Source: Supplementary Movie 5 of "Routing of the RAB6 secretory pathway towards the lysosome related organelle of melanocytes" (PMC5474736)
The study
The authors use cultured pigment cells, mainly the human melanoma line MNT-1, and mice to ask what the small GTPase RAB6, known from traffic between the Golgi and the cell surface, does in cells that make melanosomes (the pigment organelles).

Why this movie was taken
It is part of the live imaging of RAB6-positive vesicles relative to melanosomes. Living MNT-1 cells, with no knockdown described, co-express GFP-RAB6 (green; reports where RAB6 is, including on vesicles) and mCherry-VAMP7 (red; a SNARE protein used here as a melanosome marker). Overlap of the two appears yellow to orange. There is one panel, a magnified area of the merged channels, filmed by spinning-disk confocal microscopy at 37 °C (one z-stack of 0.3 µm, 300 ms exposure per channel). The white circle was drawn by the authors to mark a place to watch. The printed clock runs from 00:00 to 00:31, apparently min:s, over 41 frames (about 0.8 s apart). Scale bar 2 µm.

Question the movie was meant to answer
How do GFP-RAB6 structures move and behave over time relative to VAMP7-positive melanosomes, in particular inside the circle?

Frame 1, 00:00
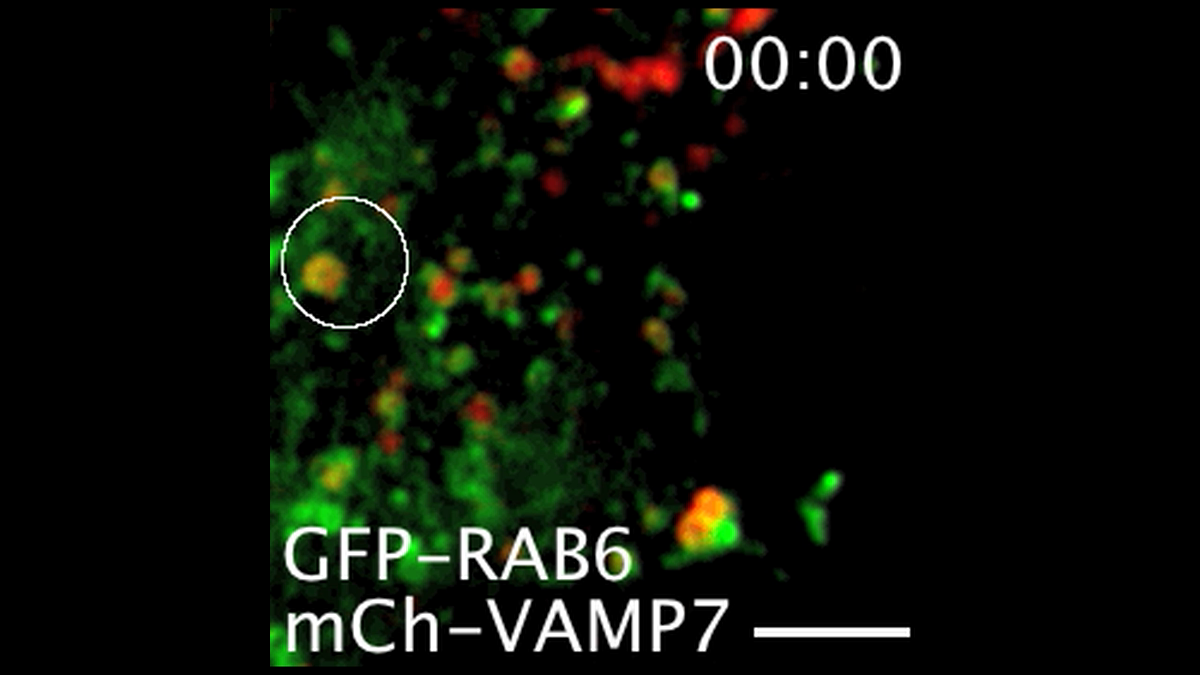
MNT-1 cells build melanosomes from endosomal precursors, which mature as cargo such as melanin-synthesising enzymes arrives in carriers. RAB6, in its GTP-bound form, sits on vesicles leaving the Golgi and recruits motors and tethers; in other cells kinesins carry these vesicles along microtubules to the cortex, where they dock with help from the tether ELKS and fuse with the plasma membrane. VAMP7 is a SNARE that helps cargo carriers fuse with melanosomes, so it marks them here, though it can also sit on late endosomes, lysosomes and carriers. The experiment asks whether RAB6 vesicles also meet melanosomes, and whether they pass, pause or deliver membrane.

At the start, the two compartments are partly intermixed. Many small RAB6 vesicles lie free in the cytoplasm, some VAMP7 bodies carry little RAB6, and others have RAB6 beside or over them, including the large VAMP7 cluster with a bright RAB6 spot at its side. The fainter RAB6 haze is probably cytosolic protein plus out-of-focus membrane. In the circle, a body roughly half a micrometre across already carries both markers. RAB6 could be on its membrane, or a vesicle could be docked or merely stacked within the resolution limit; one frame cannot separate these, so shared movement or loss of signal will matter.

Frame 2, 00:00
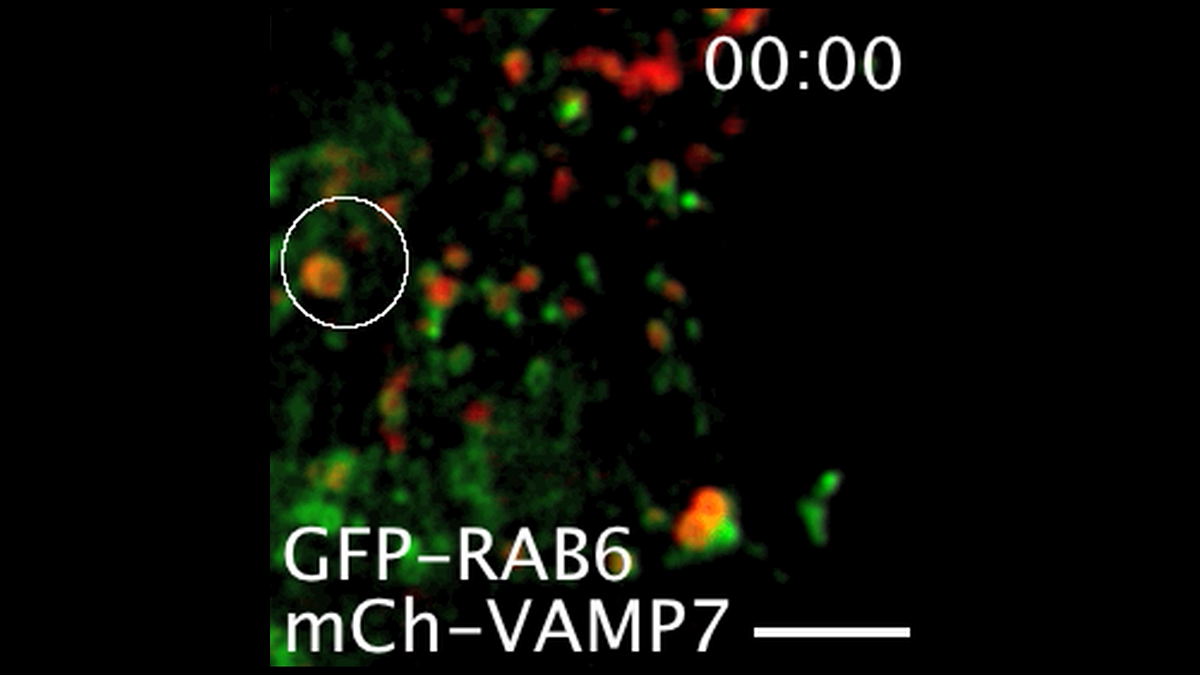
Over less than a second most melanosomes hold position while a few small carriers shift, as expected if many organelles are tethered, probably by actin or by balanced motors, and only some are being transported. The circled body stays put and keeps both markers. Its RAB6 share looks lower, but RAB6 also looks weaker relative to VAMP7 on several other bodies and in the cytoplasmic haze, so this could be bleaching or frame-to-frame variation and is not yet evidence of RAB6 leaving. A faint VAMP7 spot is now visible beside it, perhaps drifting into focus.

Below and outside the circle, a RAB6 structure next to a VAMP7 melanosome now extends toward it, which could be a docked vesicle deforming or a neighbour coming into view. VAMP7 structures flanking a RAB6-positive body have also lengthened, possibly as tubules or moving carriers. The large VAMP7 cluster keeps its RAB6 spot at its side, so that contact outlasts a chance crossing of a fast-moving vesicle, though fusion is not shown.

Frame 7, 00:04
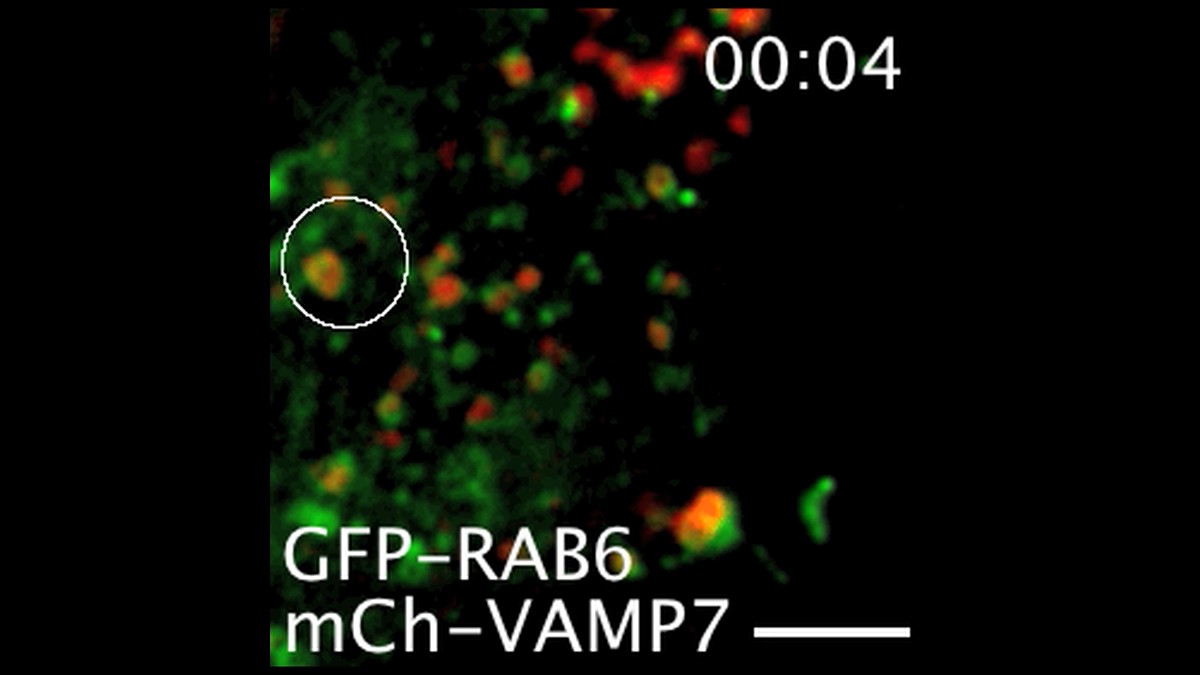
RAB6 vesicles and VAMP7 bodies make contacts of different lifetimes here, some lasting seconds and others brief. The clearest lasting one is at the bright RAB6 structure below the elongated VAMP7 cluster: VAMP7 signal already overlaps its edge at the start, then strengthens and sits clearly to one side from about 2 s to 4 s, the two signals side by side rather than merged. This suggests apposition or tethering, with the VAMP7 body shifting along the RAB6 membrane or coming into focus; no arrival from a distance is seen. In the central group, a small VAMP7 body seems to touch a RAB6 vesicle, then moves away roughly half a micrometre while the vesicle stays. That looks like a motor-driven carrier passing by without fusing. Two neighbouring VAMP7 bodies are briefly bridged, then resolve again, so any exchange there is unproven.

The circled body stays anchored and retains both markers. Its RAB6 keeps pace with the RAB6 signal in the rest of the cell to within about a tenth, and the fall of about a quarter at the start was shared by the whole field, so nothing here indicates release. Several seconds of co-localisation make a chance crossing less likely, but docking and RAB6 on the melanosome's own membrane both remain possible.

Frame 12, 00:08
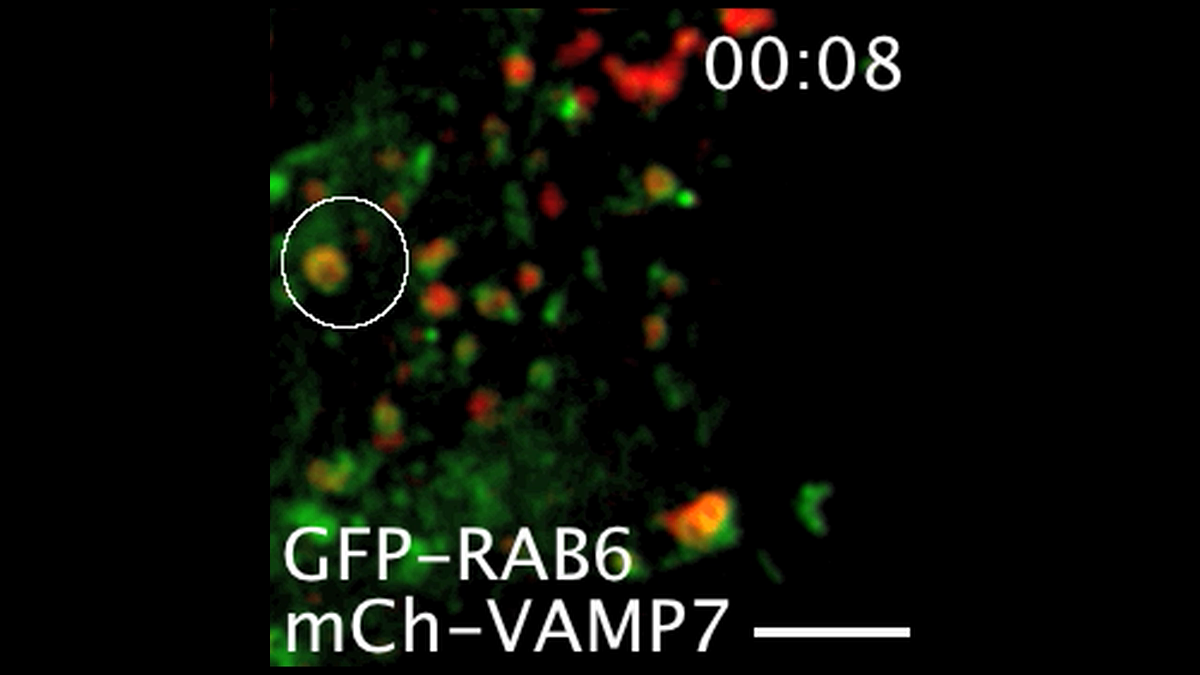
RAB6 transport now runs toward the circled region. By 7 s a bright RAB6 carrier comes into view between the circle and the bright RAB6 structure with its VAMP7 neighbour, then travels about 0.75 µm toward the upper edge of the circle and stretches along its path. At roughly 0.3-0.7 µm/s with a fairly steady heading, motor transport along a microtubule is the likeliest cause. It ends close to a VAMP7 body at the circle's edge, but no contact is established.

The circled melanosome barely moves and keeps both markers. RAB6 is patchy over it, with a slightly weaker centre at 5-7 s that is gone by 8 s, so there is no stable rim. The movie therefore cannot yet tell RAB6 on the limiting membrane from RAB6 vesicles lying over or against a body this close to the resolution limit.

The earlier side-by-side RAB6-VAMP7 contact persists without merging, supporting tethering. A VAMP7 body separates from the elongated cluster, either by fission or because neighbours moved apart, while two peripheral VAMP7 bodies disappear, probably leaving focus.

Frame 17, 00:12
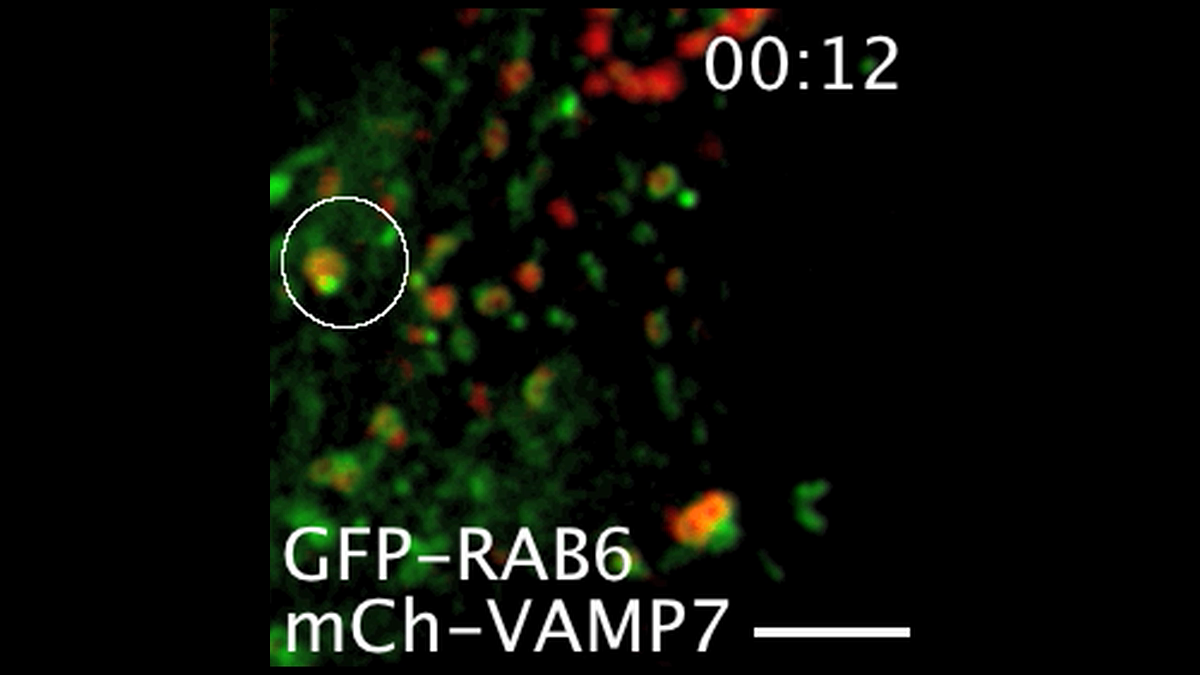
A RAB6 spot takes hold of the circled melanosome, but its approach is not clearly seen. The incoming carrier passes the VAMP7 body at the circle's edge by 9 s without stopping. At 10 s two RAB6 signals appear further in: a compact spot on the melanosome's near flank, and a dimmer carrier just inside the circle. The dimmer one lies on the incoming carrier's heading at its earlier pace, about 0.5 µm/s, and matches its brightness by 11 s, so it is the likelier continuation. It then waits about 0.8-1 µm from the melanosome's centre. For the flank spot to be the incoming carrier, it would have covered ~1.2 µm at about 1.6 µm/s, which is within the range of Rab6 vesicles in HeLa cells [PMC7710357]. Together the two signals carry nearly twice the RAB6 of the incoming carrier, so one carrier splitting is unlikely; one of them probably came from another plane.

The flank spot moves to the lower flank within a second and stays, which suggests capture by a tether or docking. It stays compact, without spreading into the membrane, so fusion is not shown.

Just outside the circle, another RAB6 vesicle settles beside a VAMP7 body from 10 s. By contrast, the long-lived RAB6-VAMP7 contact below the elongated cluster separates by 12 s, so apposition can end without visible merging.

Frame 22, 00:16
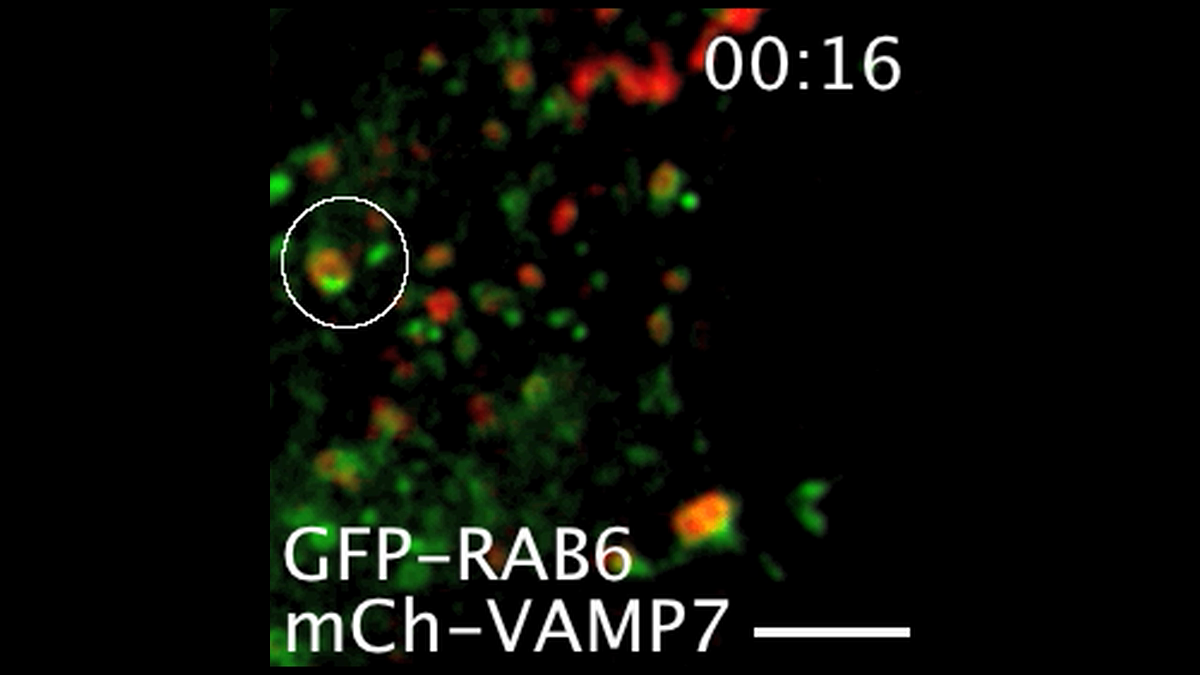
The RAB6 vesicle at the circled melanosome stays engaged for at least five seconds, long enough to favour tethering or docking over a passing encounter. It lengthens slightly from a compact spot into a crescent along the lower rim by about 14 s and keeps that shape to 16 s. The vesicle may be flattening against the melanosome as contact widens, or its membrane may be starting to merge. RAB6 over the rest of the melanosome neither rises nor falls as the crescent forms, so the crescent is neither spreading into the rim nor gathered from it; completed fusion is still unproven.

A second RAB6 carrier hovers near the melanosome. The dimmer carrier inside the circle slips back about 0.2-0.3 µm toward the circle's edge by 14 s, then a rod-shaped carrier is back inside at 15 s and lingers about 0.7 µm from the melanosome's centre. Most likely it is the same carrier moving back and forth, as opposing motors or a loose tether would allow, although a new arrival cannot be excluded. Its elongation suggests a short tubule.

Just outside the circle, another RAB6 vesicle stays beside a VAMP7 melanosome until about 15.5 s, more than five seconds in all, then probably slides along its flank and leaves by 16 s. Contact of this length therefore does not commit a carrier to fusion, which cautions against reading the circled contact as delivery.

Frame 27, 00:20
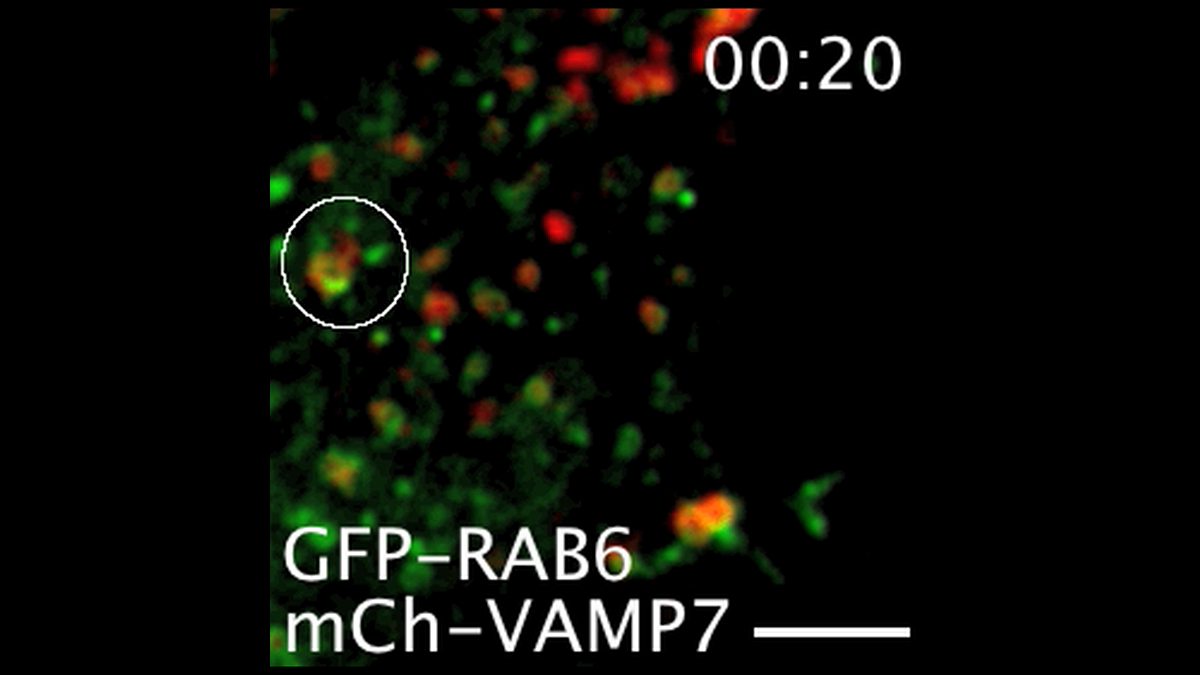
The RAB6 crescent stays engaged with the circled melanosome, now for about nine seconds since it took up the lower flank, so a passing encounter is unlikely. Its length and brightness hardly change between 16 and 20 s, and RAB6 neither spreads around the whole rim nor disperses. Rapid full merging with the melanosome membrane would be expected to dilute the crescent, so a stable docked state fits better, though a restricted RAB6 domain on that membrane remains possible.

The rod-shaped RAB6 carrier beside it holds position throughout, suggesting it is tethered or stalled rather than arriving. Instead, VAMP7 signal builds up against the melanosome's upper flank, probably the small body from the circle's edge moving in about half a micrometre, though focus change is possible.

Below the neighbouring VAMP7 melanosome, two RAB6 vesicles part: one stays at its flank while the other creeps away at roughly 0.1 µm/s, slow for sustained motor runs. The elongated VAMP7 cluster opens from 17 s into separate bodies, favouring clustered organelles moving apart, although fission cannot be excluded.

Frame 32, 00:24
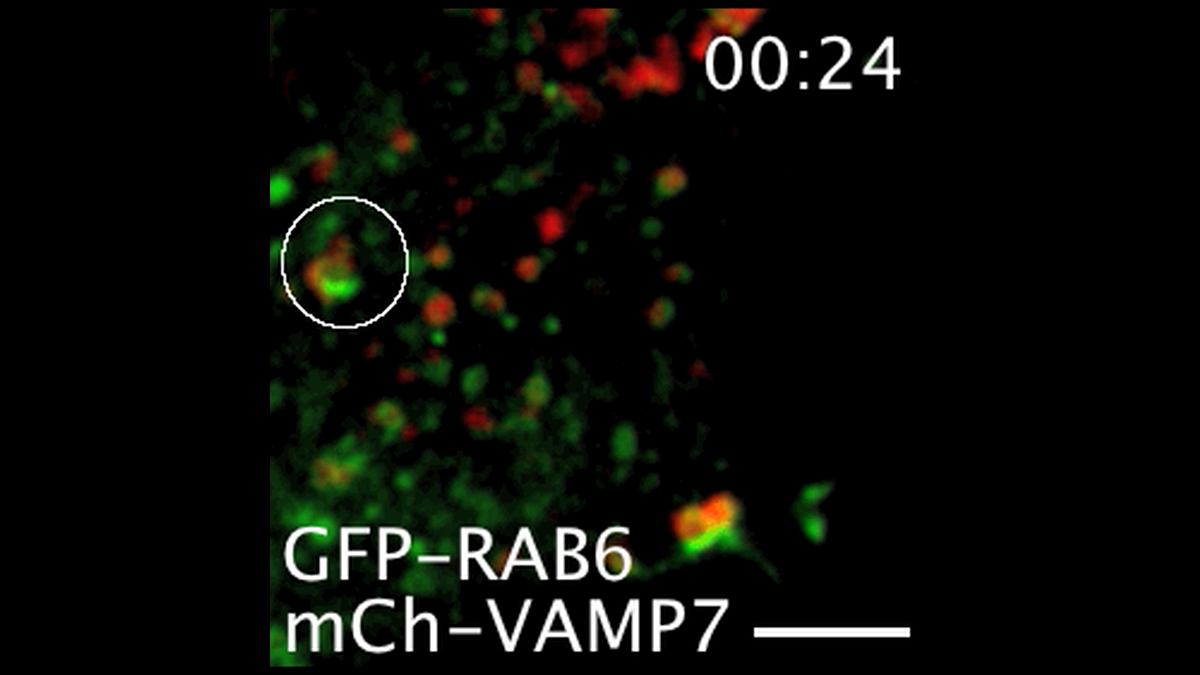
A second RAB6 carrier probably joins the first at the circled melanosome. The rod-shaped carrier waits until about 22 s, then turns and closes in, stretching along the near flank by 23 s. By 24 s it is no longer separate, and the RAB6 crescent on the lower rim is brighter and longer. It covers roughly 0.6 µm in about 2 s, so its pause was temporary. Motor pulling or capture by tethers could draw it in. The two RAB6 membranes may have fused with each other or simply lie together at one docking site. RAB6 remains concentrated on that side, so delivery into the melanosome membrane is still unproven. The VAMP7 signal at the upper flank weakens.

The large VAMP7 cluster gains a RAB6 structure in a similar way. From 20 s it brightens on the thin RAB6 strand below the cluster, moves in along the cluster's underside at about 0.1-0.2 µm/s, and by 24 s joins the RAB6 spot already held there to form a band. Nearer the cell edge, a bright RAB6 vesicle that had stayed parked beside a VAMP7 body since the start vanishes between 21 and 22 s. That VAMP7 body stays in focus and gains no lasting RAB6, so fusion with the plasma membrane or loss of the vesicle alone from the focal plane is likelier than delivery to its neighbour.

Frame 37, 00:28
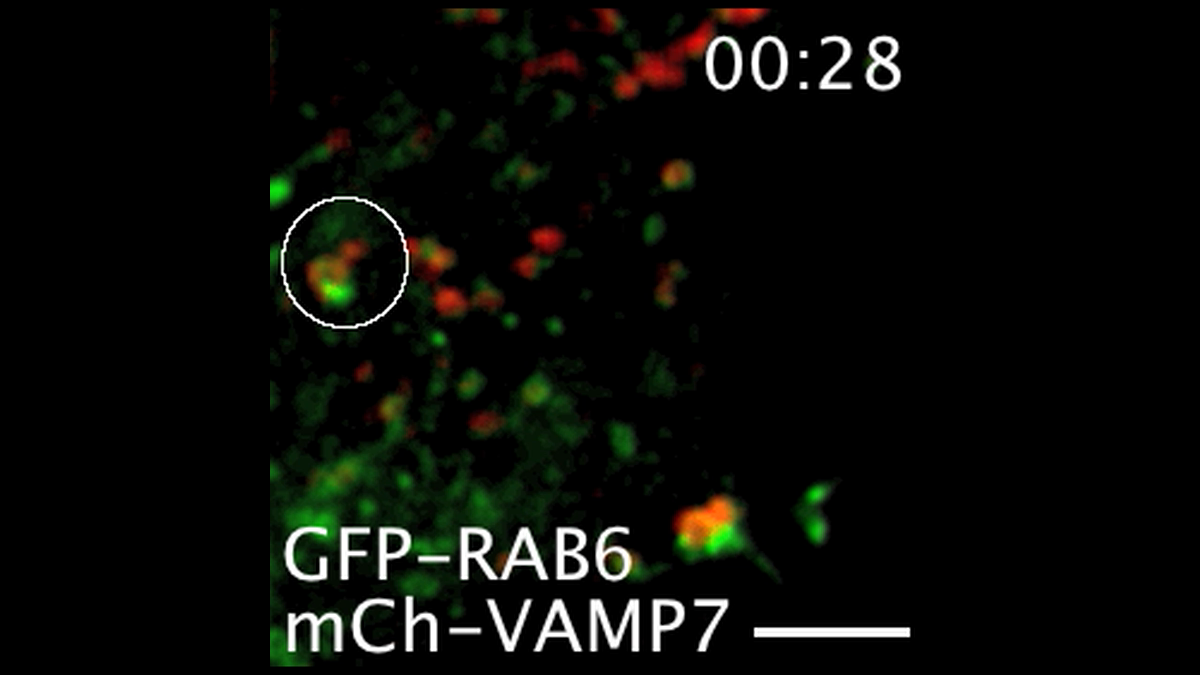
The RAB6 membrane stays docked on the circled melanosome without dispersing, now about 17 s after it first took up the lower flank. It shortens slightly into a compact cap by 28 s and shows no spread around the rim. The two carriers therefore probably still share one tethering site; stalled fusion or a lasting RAB6 domain on the melanosome membrane is also possible. At the opposite flank, VAMP7 signal sharpens into a small lobe that reaches outward. It could be a tubule exporting membrane, or the small body that came in earlier now pulling away; scission is not seen.

Just outside the circle, a VAMP7 body joins a dual-positive neighbour at 25 s, perhaps by a fast run of the small spot nearby or from another plane. The pair then separates partly, with RAB6 between them. A VAMP7 body in the central group loses its thin tail by 26 s and rounds up, consistent with a tubule retracting or detaching, and it shifts closer to its neighbour.

